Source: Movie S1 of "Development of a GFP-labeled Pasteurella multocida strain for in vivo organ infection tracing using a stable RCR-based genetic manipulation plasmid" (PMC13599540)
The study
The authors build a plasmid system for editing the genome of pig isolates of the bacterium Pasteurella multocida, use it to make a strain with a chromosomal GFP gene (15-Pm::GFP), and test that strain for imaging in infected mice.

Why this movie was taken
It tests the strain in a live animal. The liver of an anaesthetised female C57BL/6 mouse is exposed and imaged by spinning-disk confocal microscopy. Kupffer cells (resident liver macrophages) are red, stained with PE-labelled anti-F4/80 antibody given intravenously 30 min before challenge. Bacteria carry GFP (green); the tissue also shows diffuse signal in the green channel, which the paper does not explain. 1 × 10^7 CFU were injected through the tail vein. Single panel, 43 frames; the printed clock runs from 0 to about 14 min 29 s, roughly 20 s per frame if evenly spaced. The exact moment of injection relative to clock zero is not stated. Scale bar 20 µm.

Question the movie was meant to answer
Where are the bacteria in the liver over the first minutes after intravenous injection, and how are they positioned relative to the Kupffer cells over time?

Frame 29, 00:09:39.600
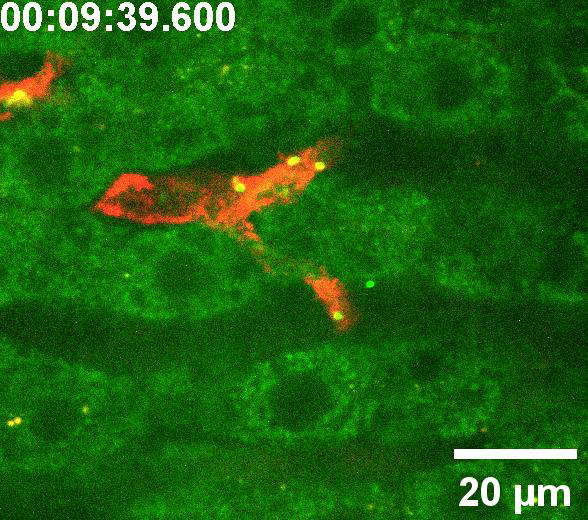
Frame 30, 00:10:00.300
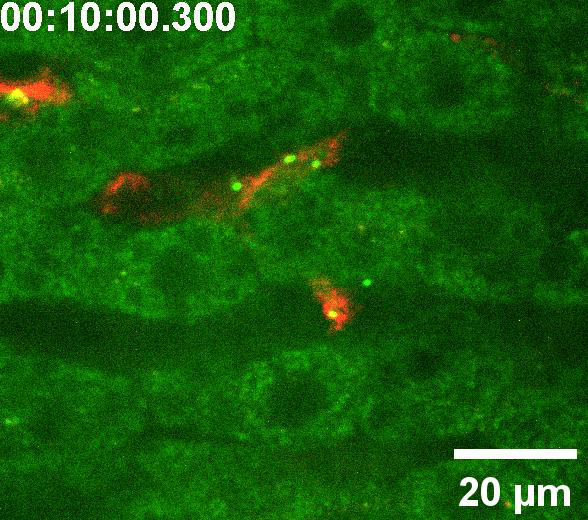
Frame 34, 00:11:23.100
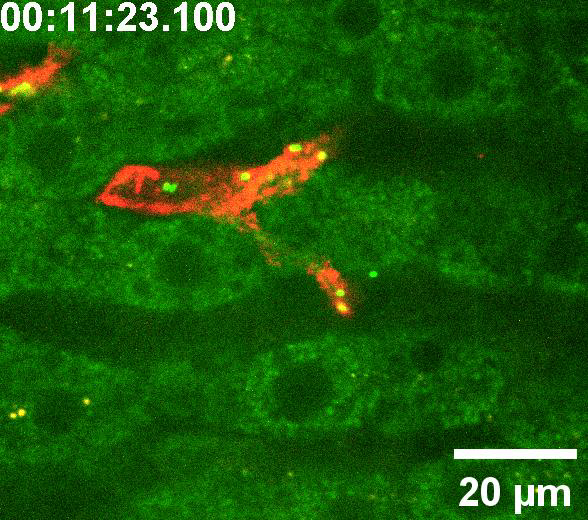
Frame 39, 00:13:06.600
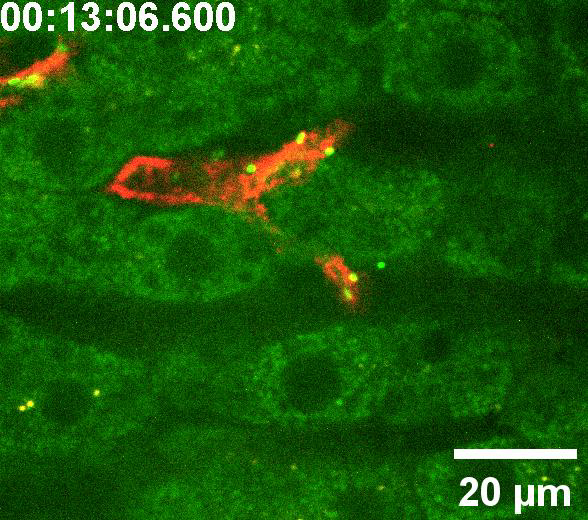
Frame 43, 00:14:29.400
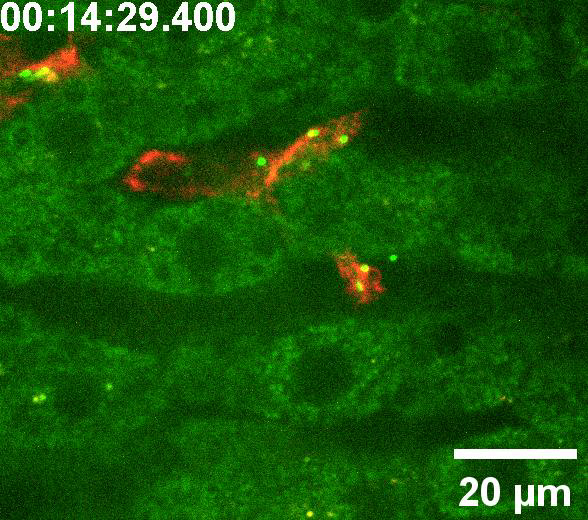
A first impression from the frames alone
A bacterial pair creeps about 13 µm at near leukocyte-crawling speed, stays together and leaves focus before it is lost. Seen: the pair sits near the inward F4/80 fold at 11:23, barely moves for a minute, then shifts about 3 µm per image. It becomes a blurred, ring-like spot at 12:46-13:27, passes the mid-body bacterium at 13:48 and is absent from the last sheet. Established: P. multocida is non-motile and free sinusoidal flow is far faster. Inference: a late speed near 9 µm/min and two lobes that stay together while changing depth suit a ride on an unlabelled crawling cell (neutrophil, monocyte or platelet-covered cell) at least as well as flow nudging loosely stuck bacteria. The creeping bacterium in the neighbouring sinusoid (6:13-7:15) could be a second example.

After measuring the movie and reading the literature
A bacterial pair slips slowly along a macrophage
Of seven bacterial spots followed on one liver macrophage, one, a pair, paused for about a minute and then moved about 13 µm along the cell's edge in uneven steps and went out of view; what moved it, and whether it truly let go, cannot be told from this movie.

What cannot be shown comes first. This movie has one plane, an image every 20.7 s and no label for blood or leukocytes, so it cannot test whether the pair let go of the macrophage, whether a hidden cell carried it, or whether both bacteria stayed together to the end.

What is seen is a real, uneven movement. Of seven bacterial spots held for at least three images on the main Kupffer cell and its lower arm, five stayed to the last frame, one faded in place, and one, this pair, moved away. After drift correction the pair appears at 11:23, shifts about 2 µm in a minute, then advances 3.1, 2.9, 0.9 and 4.6 µm per image, 12.7 µm net by 13:48. Stationary neighbours move at most about 0.16 µm per image meanwhile. The first minute is not special, since other spots on this cell shifted by similar amounts at other times. Only the three large steps stand out, and the reader's steady 9 µm/min is really 0.9 to 13.

From frame 39 the spot is dimmer, and at frame 40 broad and multi-lobed, while its neighbour stays bright. That suggests a change of depth, but its flux is below that of one bright bacterium, so loss of one partner also fits. A dim spot remaining at the first resting place is an older bacterium that faded there, not a piece of the pair.

The path runs from the dim middle of the red outline, along its upper edge, into the dark lumen strip. My best account, untested, is weak holding with slips along the cell margin (about 45%). Carriage on the macrophage's own membrane (25%), on an unlabelled crawling cell (20%) and false linkage or a lost partner (10%) remain. A search for a moving cell shadow was negative but could not have seen one. The second slow mover went 3.3 µm in 62 s in another sinusoid, away from red cells, and is only loosely similar.

The paper reports rapid capture. Its Fig. 5C could not be opened; its legend limits it to 10 min, before this event. The text searched and both supplements hold no tracking. The nearest opened study images Klebsiella flowing past or held on Kupffer cells, with occasional bacteria-associated neutrophils; Borrelia dragging is over twenty times faster. What is left is one event: a caution that a bacterium still for a minute may not be retained.

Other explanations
(1) Ride on an unlabelled crawling leukocyte or iNKT cell, ~20%. For: speed range is plausible for crawling cells (general knowledge; no opened passage gave a number). Against: stop-and-go; no cell seen. The shadow test is negative (darkest-disc change -0.04, -0.03, -0.04, +0.02; null minima to -0.08) but uninformative: the Kupffer body is only 2-11% darker than the lumen patch in six of seven frames (frame 41's patch contains the object). (2) Carriage on the Kupffer cell's own membrane or protrusion, ~25%. For: frames 34-40 lie over or at the edge of the red outline, and earlier spots on this cell moved 0.7-1.3 µm per image, like the pair's first minute. Against: no other linked spot exceeds 1.34 µm per image (though the linker cuts off at ~1.5), the mid-body neighbour moved ≤0.16 µm at the time, and frame 41 lies beyond the red. (3) Different bacteria joined into one track, or one partner lost, ~10%. For: 20.7 s gaps, shape changes, 4.6 µm last step, halved flux. Against: one candidate per frame on a smooth route. Faint blurred spots do appear on the same route at frames 9-13. Drift, repeated frames and bleaching are excluded.

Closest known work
Nearest: PMC9342791 (opened), intravital imaging of encapsulated Klebsiella and Kupffer cells at 2 s intervals; some capsule types mostly flow past, others are immobilised, and neutrophils were 'occasionally seen' passing with circulating or immobilised bacteria. Same setting and both candidate mechanisms touched on; no minute-scale stop-and-go displacement in the passages read. What is left as new: one P. multocida pair with a measured pause and slow slip. PMC2542414 (opened): Borrelia tethering, dragging, stationary adhesion; same kind of reversible motion, but motile spirochaetes, skin vessels, >20 times faster. PMC12705745 (opened): CRP-dependent tethering of encapsulated bacteria to Kupffer cells, otherwise smooth passage; no slow release in passages read. PMC7527534 (opened): crawling immune cells in sinusoids, no bacteria carried in passages read. PMC13722319 (opened): Kupffer review; its platelet reference PMC4972575 could not be opened. PMC5770890 (opened): neutrophil crawling in injured liver, no numeric speed in passages read. PMC1073691 not openable.

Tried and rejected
Tissue drift (registered; nearby bacteria still). Repeated or spliced frames (all differ). Bleaching (mid-body flux steady). A fragment shed by the pair (dim spot predates it). Dark-cell shadow (negative, no power). Red annulus around the pair (varies with focal plane). Flow direction from streaks (no sign). First search for the second creeper clipped frame 22; repeated with a wider window. Automatic linking of the whole pair track (steps exceed its limit).

